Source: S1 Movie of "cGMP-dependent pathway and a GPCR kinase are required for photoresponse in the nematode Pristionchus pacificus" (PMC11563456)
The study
The authors ask whether P. pacificus, a nematode without eyes that is used for comparison with C. elegans, senses light. They shine light of different wavelengths on the head or whole body of freely crawling worms, score their movement, and look for genes and neurons involved.

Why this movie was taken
It shows the head-illumination assay on one worm of the wild-type strain PS312. In this assay, one-day adult hermaphrodites are placed singly on agar plates with a thin bacterial lawn, kept in the dark for at least 10 min, and lit on the head while moving forward. Here blue light (470 nm) is applied to the head after 5 s; a "Light on" label appears in the movie. Single panel, seen through a stereomicroscope; no fluorescent marker is described. The light intensity for this clip, the frame interval and the scale are not stated, and no clock or scale bar is visible in the first and last frames. Many frames in the file are repeats.

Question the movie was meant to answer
Does the worm's movement change when blue light is applied to its head, and if so, how and how soon?

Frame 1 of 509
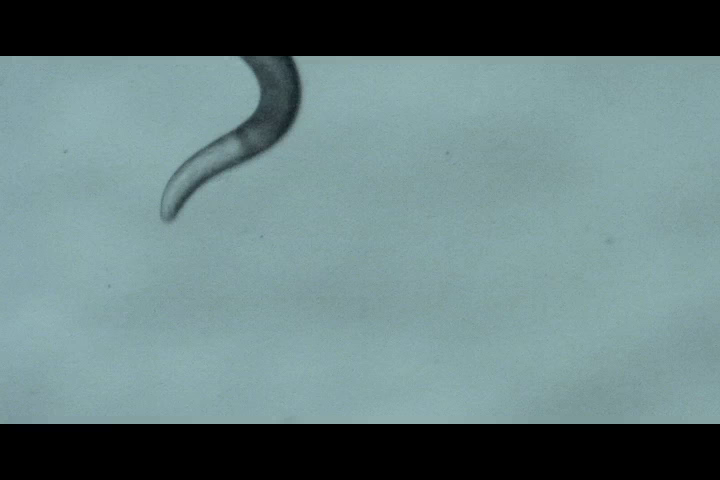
The animal is a crawling *P. pacificus* hermaphrodite whose front end has entered the field. The blunt, translucent end is the head and pharynx region, and the dark trunk behind it starts where the granule-filled intestine blocks transmitted light. Nematodes lie on one side and crawl by alternately contracting dorsal and ventral body-wall muscles, passing bends backward along the body to push forward. In C. elegans, separate sets of premotor interneurons, with AVB prominent for forward and AVA for backward crawling, drive the motor neurons and compete with each other, so a noxious input at the nose can flip the wave and reverse the worm.

The worm has no eyes, but C. elegans senses short-wavelength light with head sensory neurons, partly through the receptor-like protein LITE-1. Whether P. pacificus has such a sense, and through which molecules, is the question. The assay asks whether blue light on the head interrupts forward crawling.

No "Light on" label is present, so this is the unstimulated baseline. The smooth opposite bends through the neck and trunk fit an ordinary crawling posture. One still cannot show direction, though the assay design implies the worm is moving forward, head first.

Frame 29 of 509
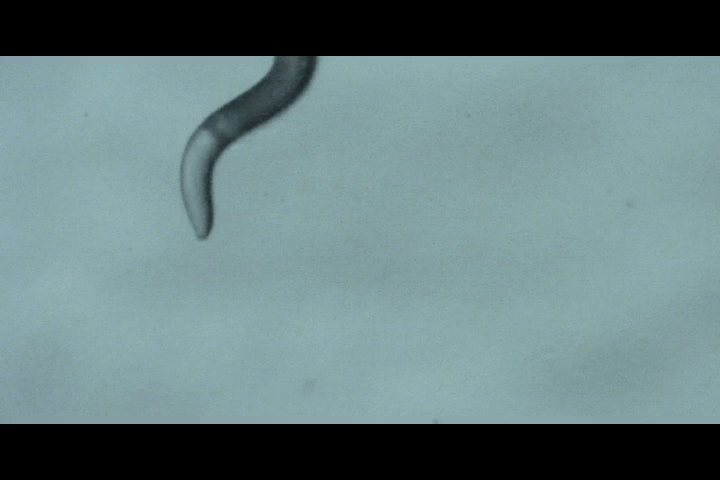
The worm is crawling forward, which settles the direction the first still could not show. Measured against specks on the agar, nose and front of the intestine each advance by about half the length of the pharynx region, a little over one body width, in roughly a second. The start of the intestine follows into ground the head occupied earlier. The plate shifts late in the interval, so the worm's real progress is larger than its position in the field suggests.

The head first swings to the opposite side, making a sharp bend near the nose. That bend then lies farther back along the pharynx region, nearly reaching the intestine. It stays almost in place on the agar while the body slides through it, as expected when head muscles start each bend and body-wall muscles pass it tailward. In C. elegans, motor neurons sensing the bend ahead of them help do this; a similar circuit is probably at work here.

No "Light on" label has appeared and no pause or reversal occurs, so this is the forward baseline for judging any light response.

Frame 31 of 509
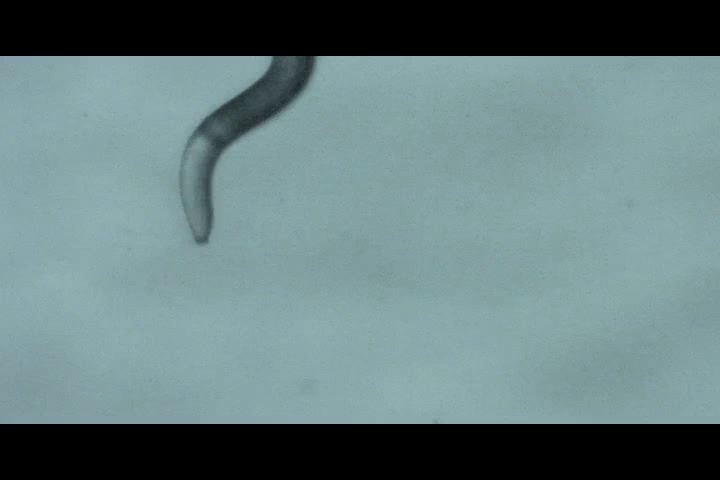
The worm is still crawling forward, with no sign of a pause or reversal. The nose and the front of the intestine both move ahead by only a small fraction of a body width, while specks on the agar stay almost in place. The neck bend holds its position on the agar as the body slides through it, so the bending wave is still travelling tailward relative to the worm. This is probably the forward motor circuit continuing undisturbed.

The advance appears in a single step because one of these frames is a repeat, so it does not reflect a halt and restart by the worm. The tip of the nose looks blunter and darker, but this comes with a general change in image sharpness and is not evidence of a head movement or a mouth response.

No "Light on" label has appeared, so this remains part of the unstimulated baseline.

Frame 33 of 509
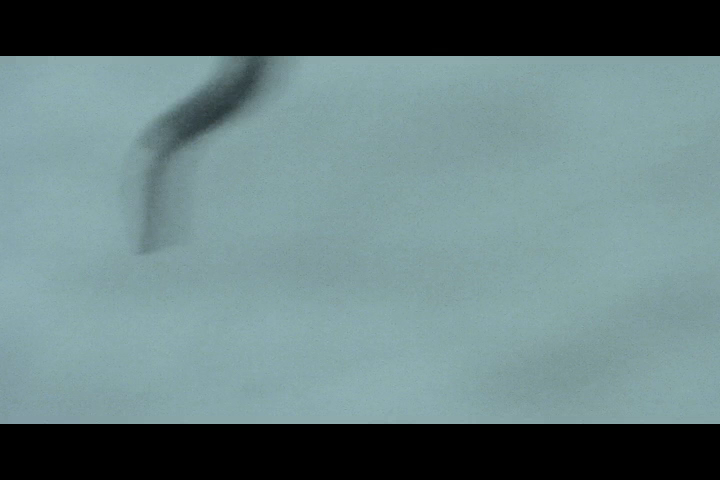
The worm shows no detectable change of behaviour here. The plate is being moved beneath the lens, probably by the experimenter keeping the head in place for illumination. Head, neck and trunk all shift sideways together by about the same amount and smear in the same direction, and the specks on the agar blur out. A crawling nematode could not do this by itself, because it pushes along its own length and the thin liquid film holding it to the agar resists sideways slip.

The neck bend is still at the junction of pharynx and intestine with roughly the same angle, so the body-wall muscles have not visibly abandoned the forward-crawling posture. The apparent thinning and paling of the head is motion blur of translucent tissue, not a contraction.

With no sharp landmark on the agar, forward progress cannot be measured in this step. No "Light on" label is present, so this jump must not be scored as a response to light.

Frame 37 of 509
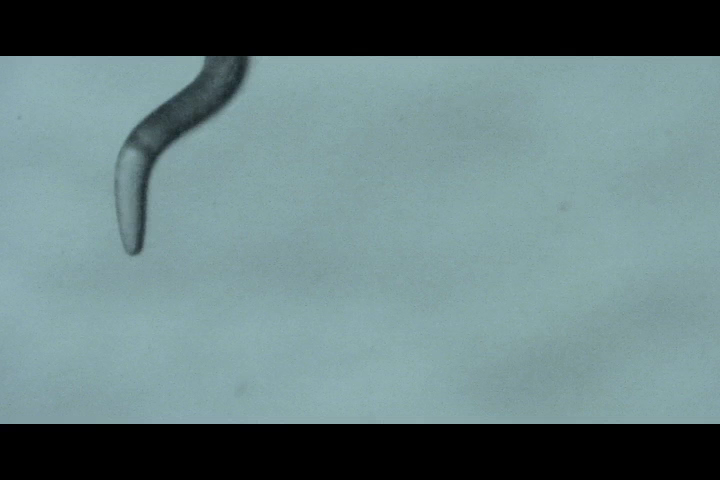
The worm keeps its forward-crawling posture, and the return of a sharp image supports reading the previous jump as plate movement. The pharynx region is again full-width and translucent, so its apparent thinning and paling was indeed blur. The main bend still lies where the pharynx region meets the dark intestine, with the nose only gently curved. The body-wall muscles have therefore neither straightened the neck nor thrown the head into a new bend.

Forward crawling has carried on through the shift. Compared with the last sharp image before the blur, the front of the intestine now lies about a fifth of a body width farther ahead relative to the agar specks, roughly the ordinary pace. Once the plate is at rest, worm and specks both stay in place over the last pair of frames. They are repeats, so this is no evidence of a pause.

No "Light on" label is present. The plate movement itself might stimulate touch- or vibration-sensing neurons, which in C. elegans can trigger reversals, but no reversal is visible here.

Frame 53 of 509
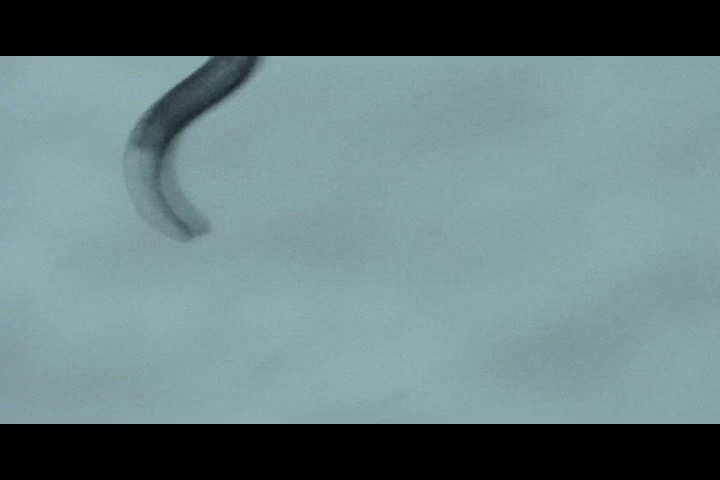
The worm makes a head bend while still moving slowly forward. The pharynx region starts almost straight. The nose then turns first, and the curvature spreads back until the whole head curves toward the inner side of the existing neck bend, so head and neck form one C. Head muscles on that inner side are probably contracting while the opposite ones relax. In C. elegans, motor neurons such as SMD and RMD drive such head bends, and related neurons probably do so here.

Against the agar specks, the nose sweeps mainly sideways while the front of the intestine creeps ahead by only a fraction of a body width, so the head steers more than the body travels. This could be ordinary undulation or an exploratory swing; a following bend to the other side would favour the former.

No reversal is visible and no "Light on" label has appeared, so such head bends are part of the baseline and cannot alone be scored as a light response. The final pale, doubled head comes with smeared specks, indicating renewed plate movement.

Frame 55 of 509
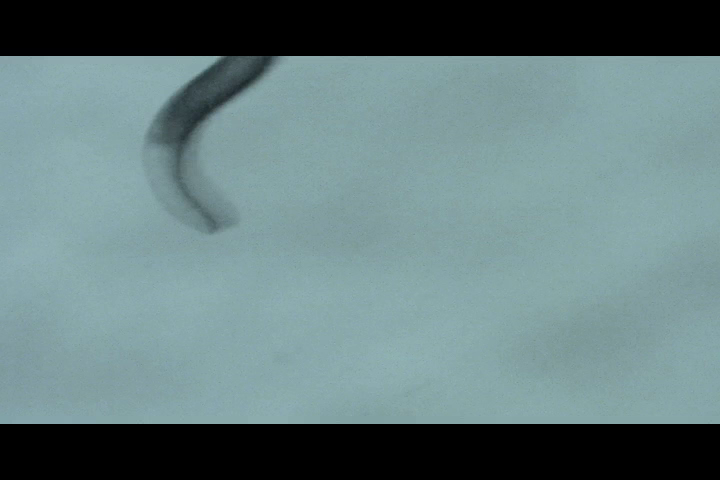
The worm shows no detectable change of behaviour here, and its body-wall muscles still hold the single C formed by head and neck. The bend keeps nearly the same curvature, with its deepest part just ahead of the intestine. Nose, neck and trunk shift sideways together, and the faint background marks move in about the same direction by a similar amount, so the plate is still being moved, probably to keep the head in position for illumination. Any forward crawling is too small to separate from that shift.

The head still looks broad and pale, with a dark line down the middle. This is most likely two overlapping images of a moving head, so it should not be read as swelling or as an open pharyngeal lumen.

No counter-bend has followed, so ordinary undulation and an exploratory swing remain equally possible. No "Light on" label is present, so this is still baseline.

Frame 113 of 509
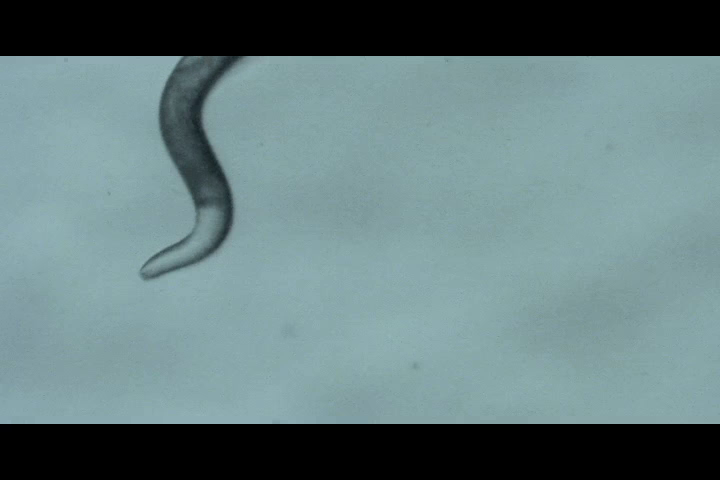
The worm completes a head swing to the opposite side while crawling forward, so the earlier C-shaped bend now looks like part of ordinary undulation rather than a lone exploratory sweep. The head first straightens, then the nose curls the other way. That new bend spreads back through the pharynx region to the front of the intestine, while the nose straightens ahead of it. Head muscles on the two sides have probably alternated, with the bend then passed to body-wall muscles behind.

Against agar specks, the front of the intestine advances by about four-fifths of the pharynx length, or roughly two body widths. The pace rises from somewhat under one body width per second to well over one as the new head bend is completed. The older bend stays almost fixed on the agar and now lies well behind the intestine's front end, so forward thrust is coupled to a tailward wave. The late plate shift hides part of this progress.

The plate movements have not visibly triggered a pause or reversal. No "Light on" label is present, so this gives a clean undulation baseline.

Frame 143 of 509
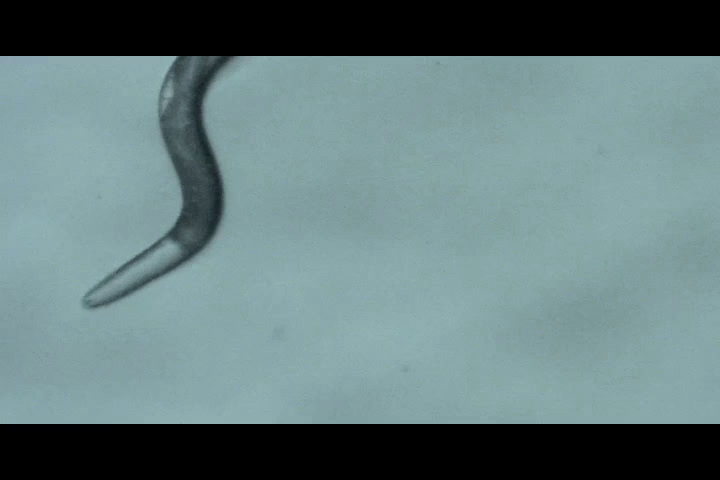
The worm continues forward undulation, now turning its head out of the curve that followed the earlier swing. The nose first curls further into that bend, then uncurls, flexes briefly the other way and ends with the pharynx region almost straight. Head muscles on opposite sides have probably alternated again, though this counter-swing is shallow and does not develop into a full bend.

Relative to agar specks, the front of the intestine advances by roughly a body width with no backward step. It moves into the bend that previously lay in the pharynx region, so the bend has passed tailward along the body and body-wall muscles still convert it into thrust. A clear patch along one side of the trunk comes into view as the body follows. It is probably gonad, most likely part of the anterior arm beside the intestine, not a new change in the tissue.

No "Light on" label is present, so this nose flexing and straightening is baseline variation, which a light response must exceed.

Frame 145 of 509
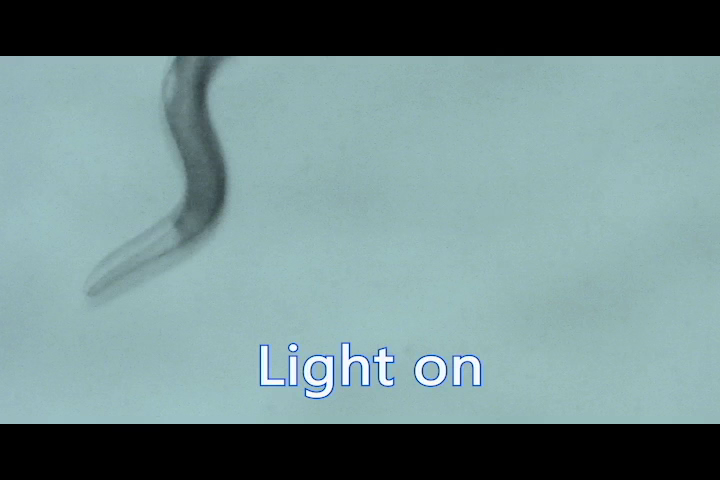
The head is now marked as illuminated, but the worm shows no detectable behavioural response. "Light on" appears over an image that otherwise repeats the one just before it, so no new posture has been recorded under the label. The worm enters the stimulus with its pharynx region nearly straight and the main bend near the front of the intestine, the posture left by forward undulation.

The stimulus probably reaches the worm at this moment. The field brightens by about 12% in a single step, in the image one frame before the label. The dark trunk brightens as well and gains even more light than the agar, as expected if an extra beam falls on the animal from above. The paler, doubled outline of head and trunk also fits a small plate shift during the exposure better than a recoil, swelling or loss of tissue.

In C. elegans, head sensory neurons convert light into electrical signals, partly through cGMP, and these can drive reversal. If P. pacificus senses this light, comparable signalling may be starting, but the evidence would be a change of pace, a halt or backward movement against the agar, beyond baseline head bends.

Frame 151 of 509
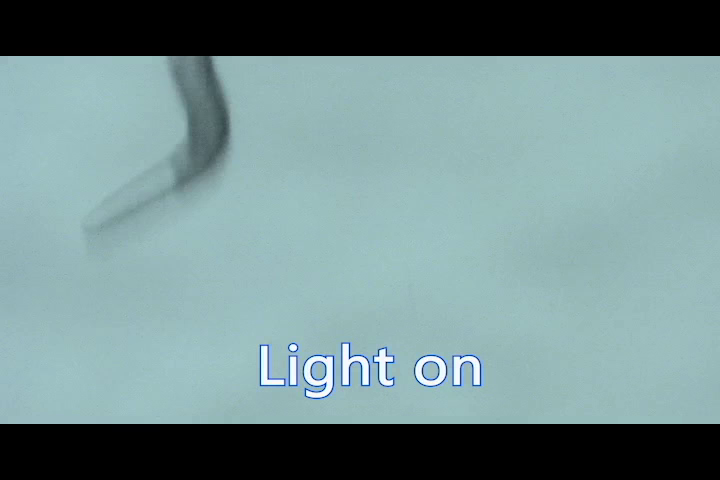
The worm shows no clear response in these first frames under the "Light on" label. Its head appears to retreat, but this is most likely another plate shift and should not be scored as a light-evoked reversal. Nose, front of the intestine and main bend are displaced together by about the same amount, partly sideways to the head's own axis, and the faint shading on the agar seems to move with them. A reversing nematode would instead draw its nose back along the head toward the bend, while the bend stayed nearly fixed on the agar.

Body-wall muscles still hold the pre-stimulus posture, with a nearly straight pharynx region and the bend just behind the front of the intestine. The pale, doubled head is motion blur.

Without a sharp agar landmark, a slight slowing or small backward step cannot be excluded. Any sensory signalling could already be under way, but it has not visibly changed the motor pattern.

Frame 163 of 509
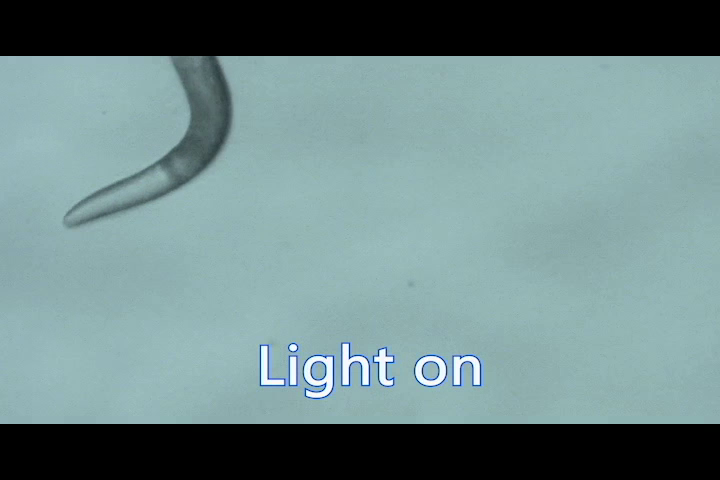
The worm is still crawling forward under the "Light on" label, with no halt or reversal so far, but it has slowed. A sharp agar speck is visible again and stays fixed. Against it, the front of the intestine creeps forward by only about a fifth of a body width, with no backward step. This supports reading the preceding displacement as plate movement rather than a recoil. The pace is roughly half the baseline average and slightly below the slowest stretch seen before the light.

The head itself is active. The nose first curls toward the inner side of the main bend, then straightens and turns the other way, leaving the pharynx region in a shallow S. Head muscles on opposite sides have probably alternated. Similar nose flexing occurred before the light, so this cannot be scored as a response on its own.

The slowing may be an early effect of light, with sensory signals beginning to weaken forward drive. Forward pace also dipped during baseline head bends, so it could still be ordinary variation. The premotor circuit has not yet switched to backward crawling.

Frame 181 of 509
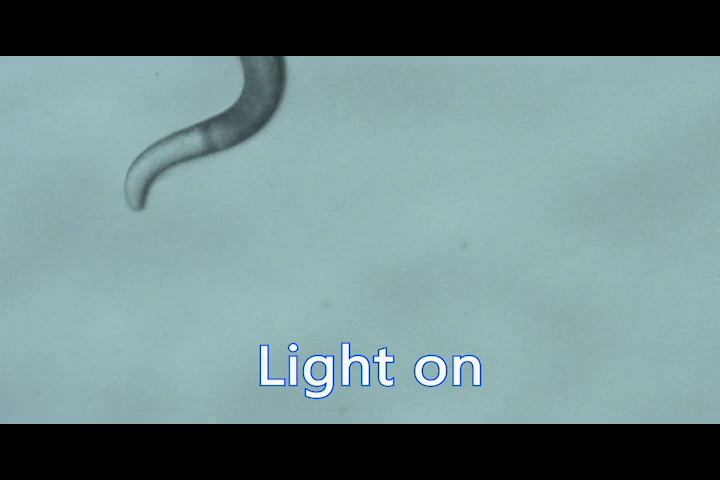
The worm is still crawling forward under the light, and its head now makes a full bend opposite to the main body bend. The shallow S deepens: the nose turns first, then the curvature spreads back to about mid-pharynx. Head muscles on the inner side of this new curve are probably contracting while the opposite ones relax.

The nose seems to retreat, but agar specks shift the same way, so this is mostly plate movement plus the sideways curl. Against the specks, the front of the intestine advances by roughly a third to half a body width without a backward step, and the main bend stays almost fixed as the body slides through it. The forward wave is therefore intact, though the pace is still only about two-thirds of the baseline average.

Similar nose-first swings occurred before the light, so undulation is sufficient explanation for the head bend, though light-biased steering cannot be excluded. If the label marks the stated 5 s onset and playback is uniform, a little over one second has passed without reversal. Any switch to backing is therefore not immediate, even if the slower crawling is an early effect.

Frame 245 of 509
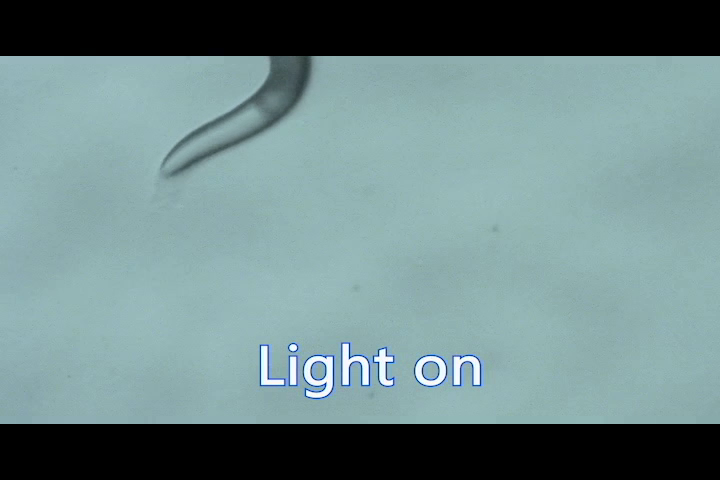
The worm has switched from forward to backward crawling, the first clear candidate for a light response. Before that, forward crawling dies away. The nose curls harder, then uncurls, while the front of the intestine creeps ahead by only about a fifth of a body width and then stays nearly in place for about one second. Head and intestine next retreat and speed up, soon faster than the earlier forward crawl. Agar specks stay almost still during the fastest part, so plate movement cannot explain it. The nose backs up by roughly a body width, and the pharynx region straightens as the intestine is drawn back into the main bend, which keeps its place on the agar. Bends therefore now move headward along the body, as in true backward locomotion rather than a head withdrawal.

Light-evoked sensory signals have probably tipped the premotor circuit toward an AVA-like backward command. With the label at 5 s and uniform playback, backing starts just under three seconds after the label. A gradual loss of forward drive before the switch would fit gradual signal build-up. No obstacle is visible, but one worm cannot exclude a spontaneous reversal or heating.

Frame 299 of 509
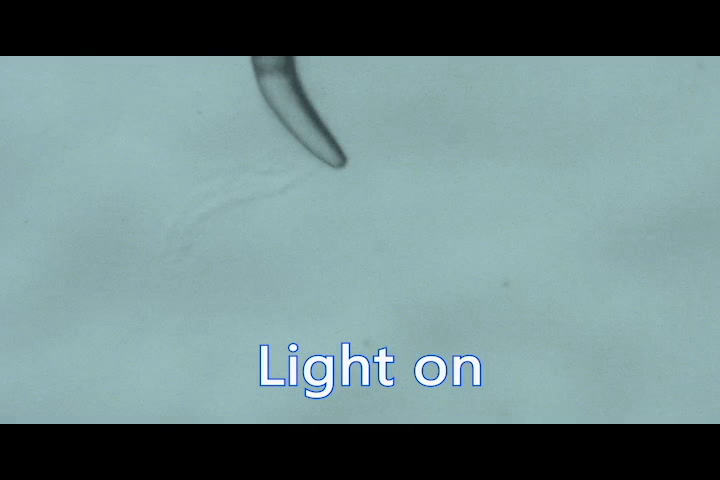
The worm keeps reversing, then slows and swings its head onto a new heading. This extends the backing seen earlier into a sustained withdrawal. Measured against agar specks, which correct for a plate shift partway through, the front of the intestine retreats by roughly two body widths, mostly in the first half of the interval. The head leaves a faint track on the agar, marking ground it has backed out of.

As backing slows, the nose bends toward the opposite side. The pharynx region curls strongly, then partly uncurls, pointing roughly 90 degrees from its earlier direction. Head muscles on the newly concave side probably contract as backward drive weakens. In C. elegans, reversals often lead into reorienting turns involving SMD and RIV neurons; comparable circuitry may act here, steering the worm away from the lit region.

The nose moves ahead in the last step while the intestine barely moves, so uncurling explains this, and renewed forward crawling is not yet established.

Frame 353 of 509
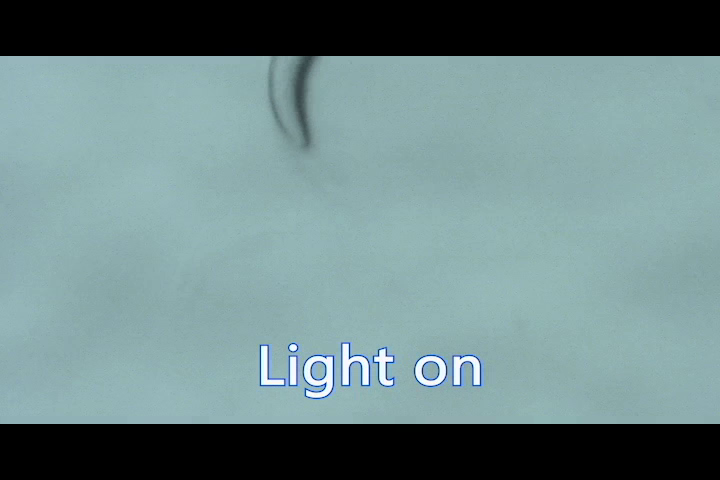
The worm pauses, then resumes backing, so the turn seen earlier did not end in sustained forward crawling. For just under a second nose and front of the intestine hardly move, the nose edging slightly forward against a fixed agar speck. The worm then retreats, slowly at first and faster later, by about one and a half body widths. The speck moves the opposite way, so plate movement cannot explain the withdrawal, and the front of the intestine leaves the field.

The nose stays bent toward the same side as the head draws back along its own length, leaving a faint track. Head muscles have therefore not made a new counter-bend, while body-wall muscles out of view probably generate the backward wave. The premotor circuit may have hovered between states before backward drive won again, consistent with continuing light input if the beam still reaches the head.

Speck, track and head blur together late on, so the head's thinning is defocus. The track is still faintly visible in the last image, and the nose is still drawing away from it.

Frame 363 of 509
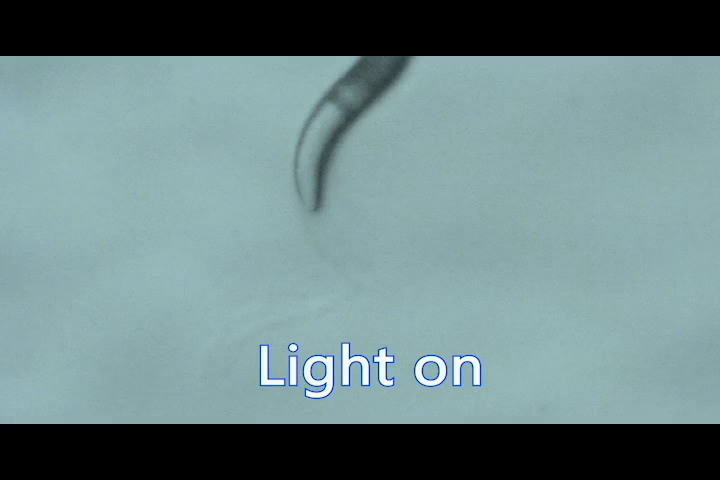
The worm is still backing, even though its head comes back into the field. Nose, pharynx region and trunk shift together, quickly at first and then hardly at all, because the experimenter moves the plate, probably to keep the head in view and under the beam. The faint track shows the worm's own movement. Between the last image in which it was visible and the sharp one at the end, the gap between the nose and the sharp corner of the track widens by about half a body width. The plate has therefore moved farther than the head, and the withdrawal has continued through the blur at about the fast pace of the initial reversal.

The pharynx region keeps the same-sided curve, so head muscles have not visibly started a counter-bend. The head is again sharp and full-width, confirming that its earlier thinning was defocus.

The backward command has thus held through a large plate movement. If the light still reaches the head, sensory drive for withdrawal may be continuing, though backing that sustains itself would look the same.

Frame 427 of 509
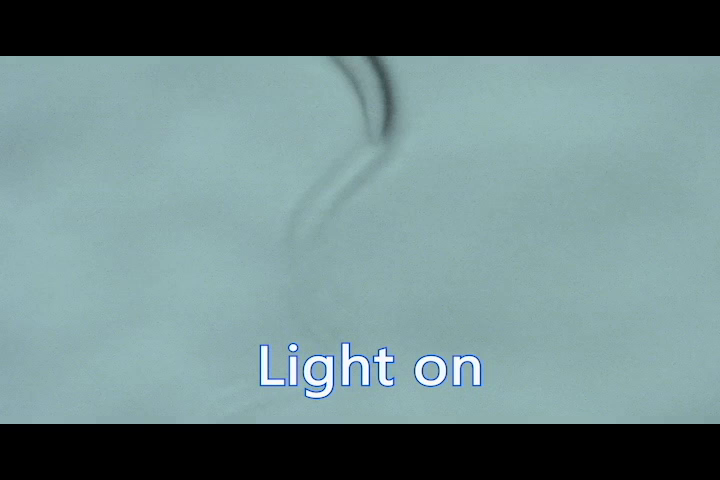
The worm is still reversing, and this now reads as a long, continuous withdrawal. The nose backs away from fixed agar marks throughout, slowly at first, then about twice as fast or more, slowing a little at the end. Allowing for one plate shift that briefly made the head seem to advance, it retreats by more than one pharynx length.

The old head curve stays behind as a bend in the track on the agar, while the pharynx region straightens and is then drawn backward into an opposite curve. The nose thus retraces the path of the body, and bends travel headward as body-wall muscles contract in backward sequence. This differs from the reorienting head swing seen earlier, so the curvature is probably imposed by the reversal wave rather than by active steering.

An AVA-like backward command has probably regained control after the pause. About ten seconds after the label, by the same timing assumption, this persistence would fit continuing light-driven input, but self-sustaining backward-circuit activity could also prolong it.

